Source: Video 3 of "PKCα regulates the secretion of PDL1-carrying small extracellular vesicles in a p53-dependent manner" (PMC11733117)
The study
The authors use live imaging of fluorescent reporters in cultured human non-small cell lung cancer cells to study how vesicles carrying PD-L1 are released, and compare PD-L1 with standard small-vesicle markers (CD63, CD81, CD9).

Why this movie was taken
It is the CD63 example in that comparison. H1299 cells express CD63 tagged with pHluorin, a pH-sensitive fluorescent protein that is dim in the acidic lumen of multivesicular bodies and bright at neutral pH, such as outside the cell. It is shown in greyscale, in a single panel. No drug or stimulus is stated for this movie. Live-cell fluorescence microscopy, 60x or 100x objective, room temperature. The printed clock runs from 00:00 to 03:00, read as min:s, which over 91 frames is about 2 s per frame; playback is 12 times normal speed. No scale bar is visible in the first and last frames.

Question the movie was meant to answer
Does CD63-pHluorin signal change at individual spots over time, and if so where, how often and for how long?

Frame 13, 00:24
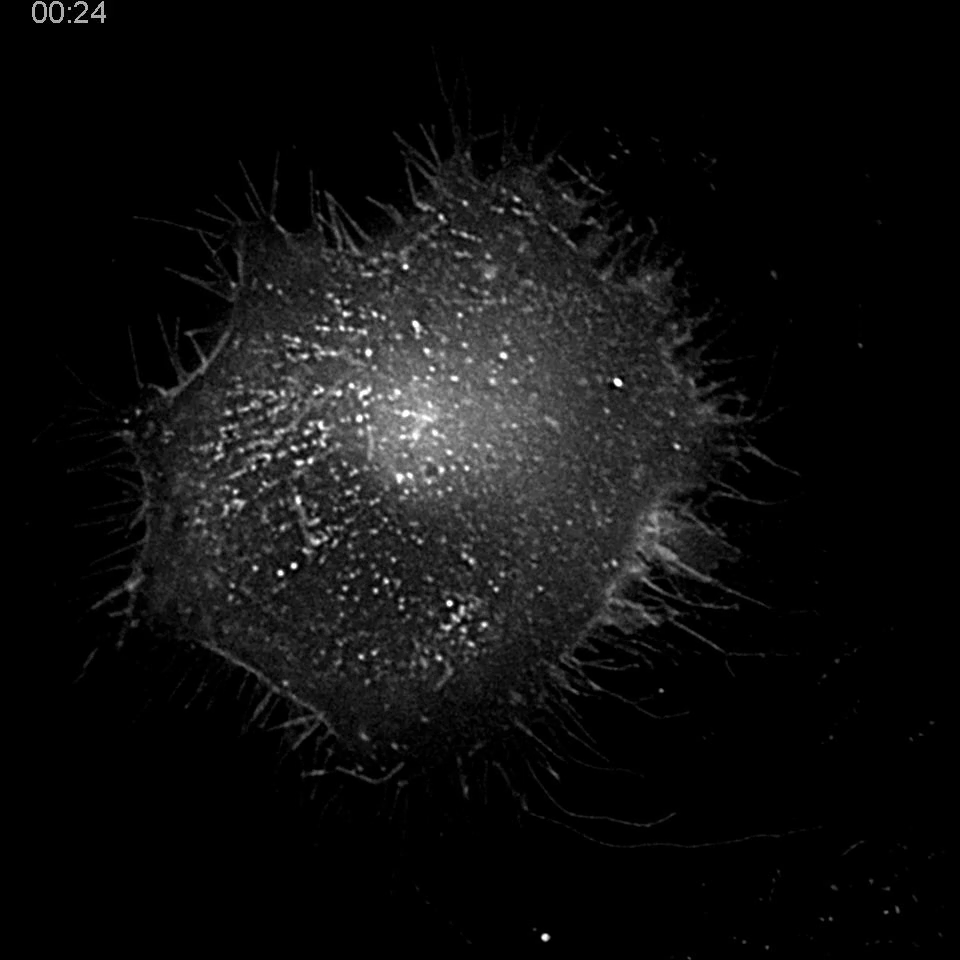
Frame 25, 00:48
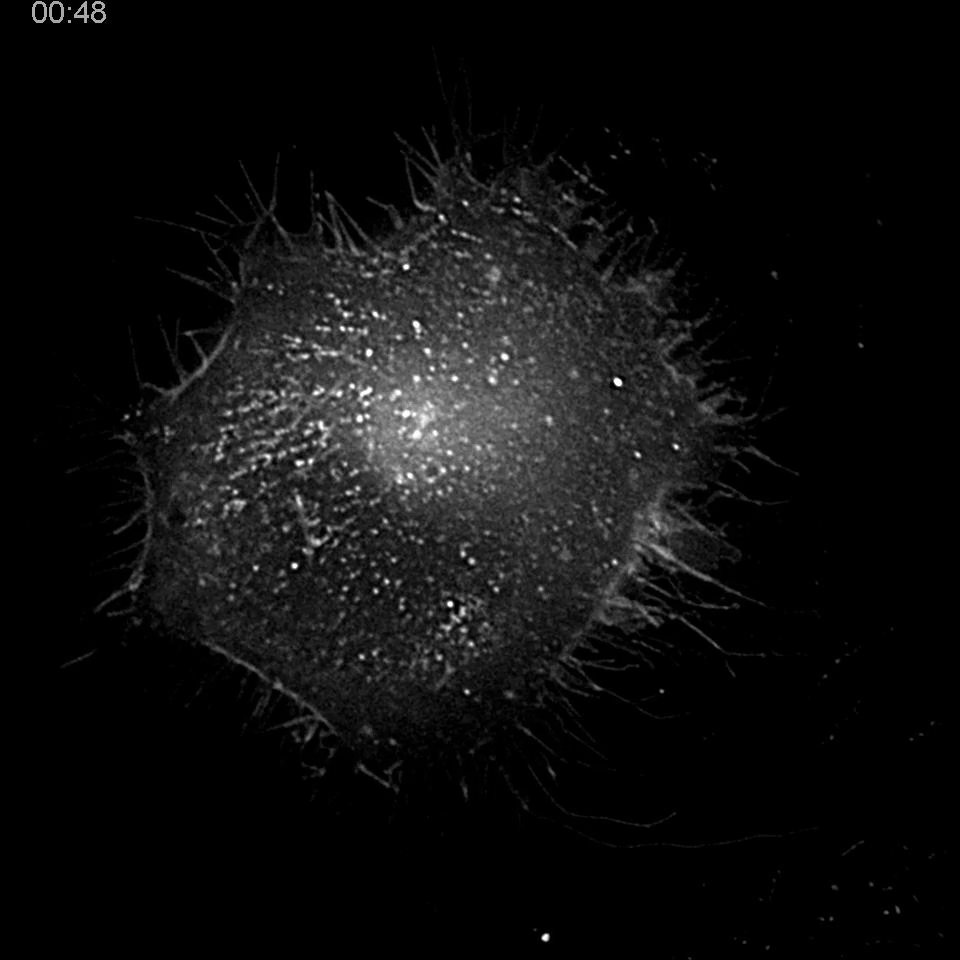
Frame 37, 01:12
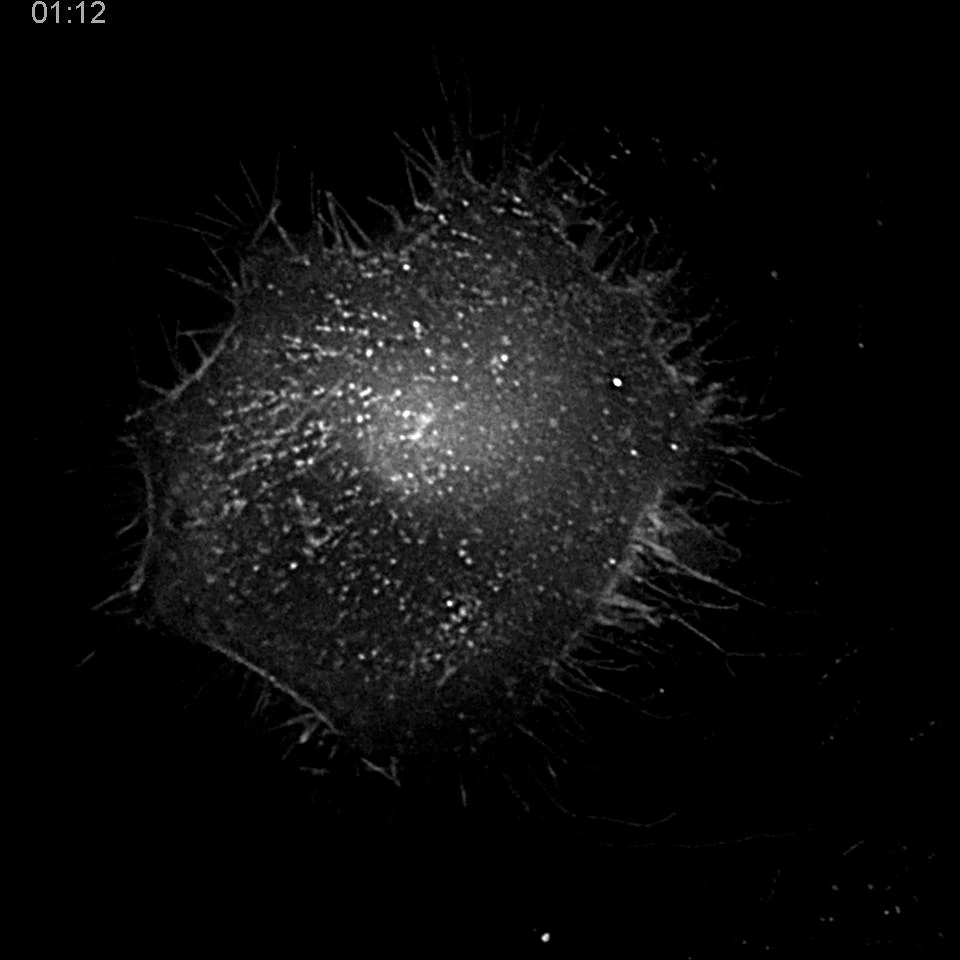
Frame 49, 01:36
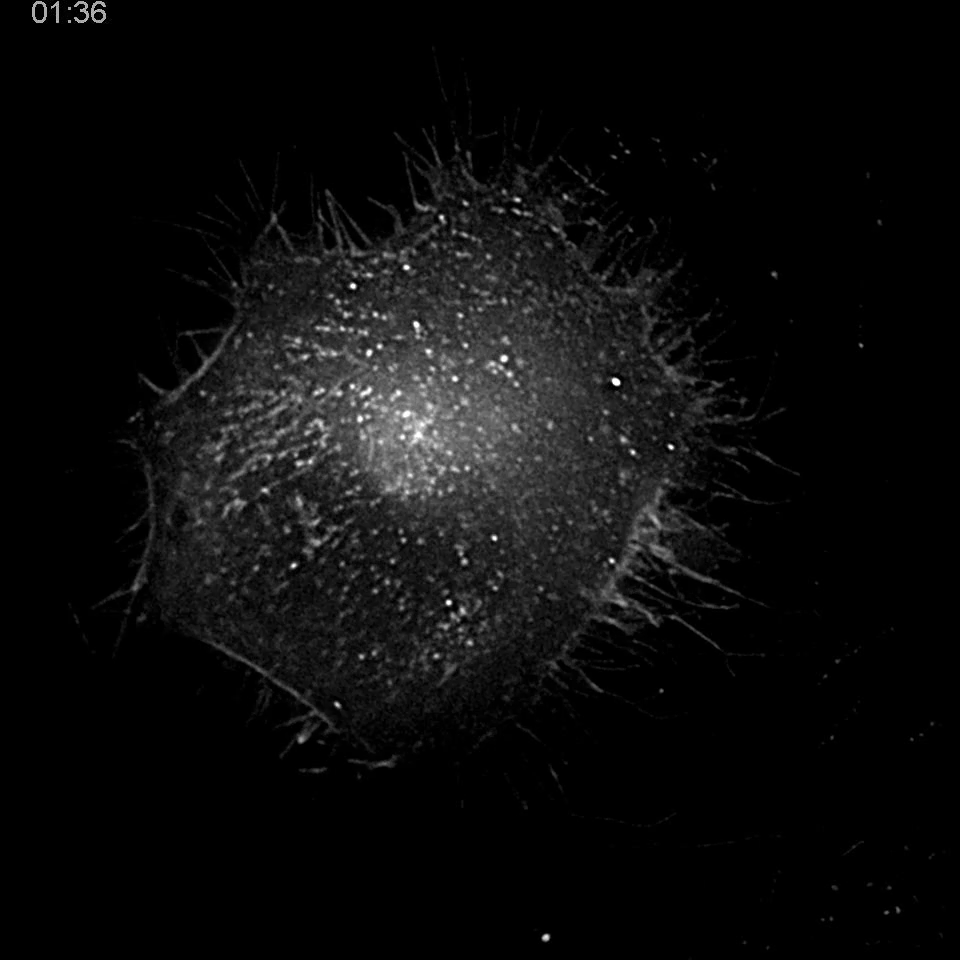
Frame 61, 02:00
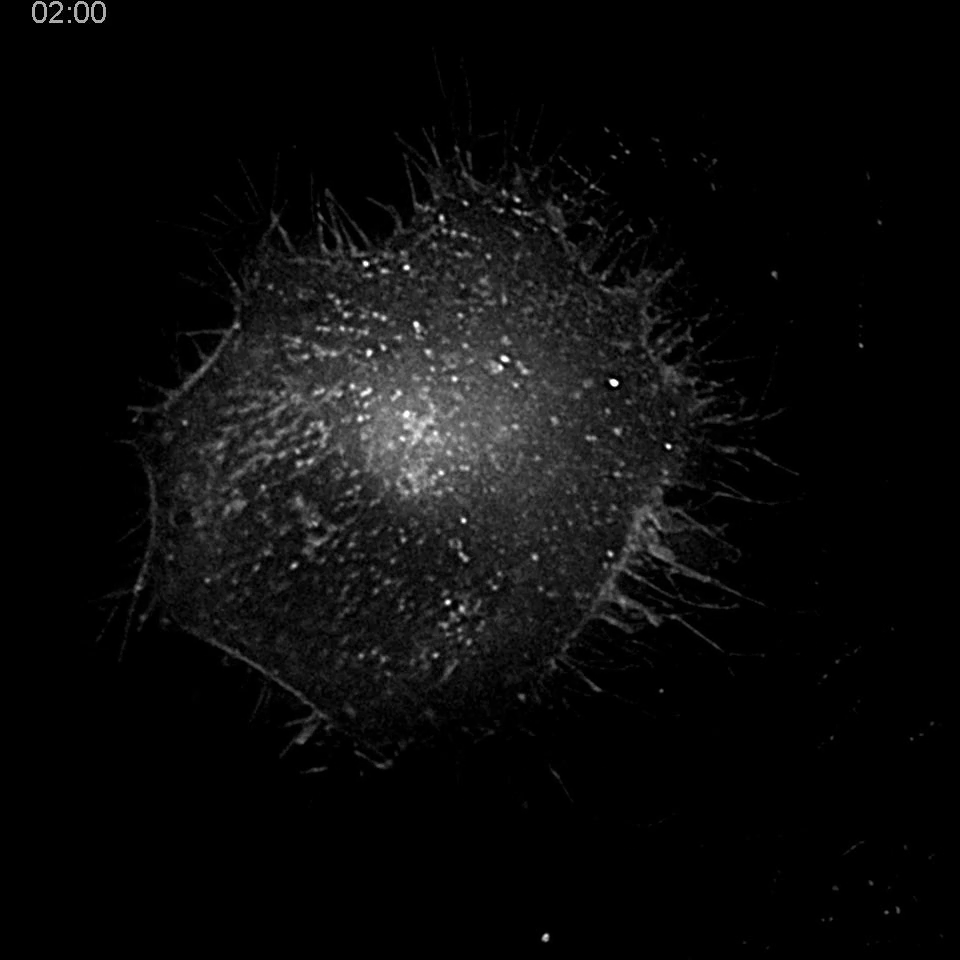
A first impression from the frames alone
Fixed CD63-pHluorin flashes fade within seconds, faster than the average reported for exosome-type fusion. Seen: about seven puncta light up within one 2 s frame, stay in place and fade smoothly; the notes estimate half-lives of about 4 to 17 s. Known: CD63-pHluorin fusion signals in HeLa lasted about 107 s on average, against 1-2 s for secretory-vesicle reporters (PMC5839777). Inference: these intermediate decays may come from CD63 on the limiting membrane spreading laterally, from smaller late-endosomal carriers with few internal vesicles, from brief fusion with rapid re-acidification, or from vesicles leaving quickly. Half-life and total duration are different measures, and bleaching shortens both. If real, not every CD63 flash should be counted as exosome release.

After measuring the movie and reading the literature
Brief CD63 flashes are real but already plotted
In one lung cancer cell, seven spots of a release reporter flash on within two seconds and lose half their light in 4-18 s, but judged by when they vanish they fit the spread of durations the paper already plots, so they are no evidence for a separate kind of release.

CD63-pHluorin brightens when an acidic endosome opens to the outside. The first reader saw about seven flashes that stayed put and faded in seconds, and suggested that some are too fast to be exosome release. The tests that would decide what is released (acid pulses, a pH-insensitive tag, a cargo marker) cannot be run on this movie.

The flashes are real, in one cell. A detector not given their positions found 7 of 7; a stricter one kept 6, losing frame 63 for 2.2 px of wobble. Each appears within one 2 s frame and then fades over several frames, reaching half brightness in 4-18 s. This is not bleaching: the cell bleaches with a 326 s time constant, and 96% of 282 older spots keep over half their light for 40 s. The focus jump at frame 73 follows every onset. Played backwards, the search finds two such events instead of ten (p 0.039). This favours sudden fusion over vesicles drifting through focus, with modest statistics.

The step to a different kind of release compares unlike quantities. The 107 s HeLa figure is the time until a spot cannot be told from the membrane. By a similar rule these seven last 8 s to more than 118 s, and four are still visible when usable film ends. Using a 10% cut-off the shortest is 14 s. Two or three do vanish well before the published mean.

The paper already measured this. Its CD63 mean is 68.6 s and its 48 events span about 2 to nearly 300 s; I read about 20 at 20 s or less. Its resting cells show about 0-7 CD63 fusions. The short events are plotted, not discussed. There is no second CD63 movie. The pattern is clear in one PD-L1 movie; the other three are too sparse.

How the light is lost is untested. A surrounding ring did not brighten in 5 of 7 flashes, rose clearly in frame 43 and within noise in frame 56, so sideways spreading may contribute, and fast spreading would be missed at 2 s. In HeLa, more than 95% of CD63-pHluorin bursts exposed internal vesicles, but that was not split by duration or done in H1299.

I infer ordinary multivesicular-body fusion at the faster end of a broad, published distribution (about 75%). A duration-sorted C-terminal pHluorin test in H1299 would settle whether the fastest flashes carry vesicles.

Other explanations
(a) Membrane CD63 on carriers spreading sideways as the main cause of fading: about 13%. Seen: a 3-6 px ring fell or stayed level while the centre faded in 5 of 7; in frame 43 it rose from 0.11 to 0.20 of the onset centre signal (pre-event SD 0.016), and in frame 56 from 0.09 to 0.12 (SD 0.036, within noise). So 1 of 7 may spread. The stacked profile broadens modestly, 1.5-3 px ring/centre 0.63 at onset to 0.86 at 8 s, then 0.57 at 12 s, less than simulated free spreading at 0.01 um2/s (pixel 0.107 um assumed). Slow release then fast spreading would be invisible at 2 s. 
(b) Brief fusion with re-acidification: about 5%; in-place loss fits, no test possible here. 
(c) Axial arrival and departure of already bright vesicles: about 6%; predicts equal counts in reversed film, seen 10 against 2, modest statistics in one cell. 
(d) Bleaching, focus or drift: about 1%; bleaching is 326 s and neighbours are stable.

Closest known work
Nearest: PMC11733117 (source, opened), which plots these durations (about 2-300 s, n=48). Left over as new: only the half-lives of 7 flashes in one cell. 
PMC5839777 (opened, passages): CD63-pHluorin in HeLa, mean 106.55 s, defined as time until indistinguishable from membrane; NPY 0.85 s, VAMP2 2.12 s. It offers vesicle sticking or departure, lateral diffusion and endosome size/composition as causes, and a C-terminal pHluorin test with >95% of bursts exposing internal vesicles. Same reporter; different cell, TIRF, different measure. It already anticipates the reader's caution. 
PMC7080514 (opened, passages): neuronal CD63-pHluorin bursts, long with slow decay; other cell and stimulus. 
PMC6080937 (opened, passages): stimulated breast cancer cells, MVBs stay fused >10 min; opposite extreme. 
PMC11605659 (opened, passages): EGFP-CD63 release >4 s in beta cells; different tag and criterion. 
PMC7190671 and PMC8445322 (opened, keyword passages): no duration analysis found. PMC5525284 (abstract only): release-plus-diffusion model suited to rival a.

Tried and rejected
A loose step detector gave nearly equal counts forwards and backwards (178 against 171) and mostly caught moving vesicles, so a stationarity and smooth-decay filter was used (10 against 2). That filter missed frame 63. Events at frames 12, 17, 35 and 60 were examined and left out: long-lived, unsteady, or lost in one frame. Frame 12 faded slowly (half in 44 s), so the movie is not made only of fast flashes. Fig. 2c was compared by eye with the frame 13 flash; similar course, surroundings did not match, no identity claimed. CD81 and CD9 kinetics were not compared: 4 and 2 events. Searches for a named short CD63-pHluorin class found none; this is limited to open titles and abstracts.

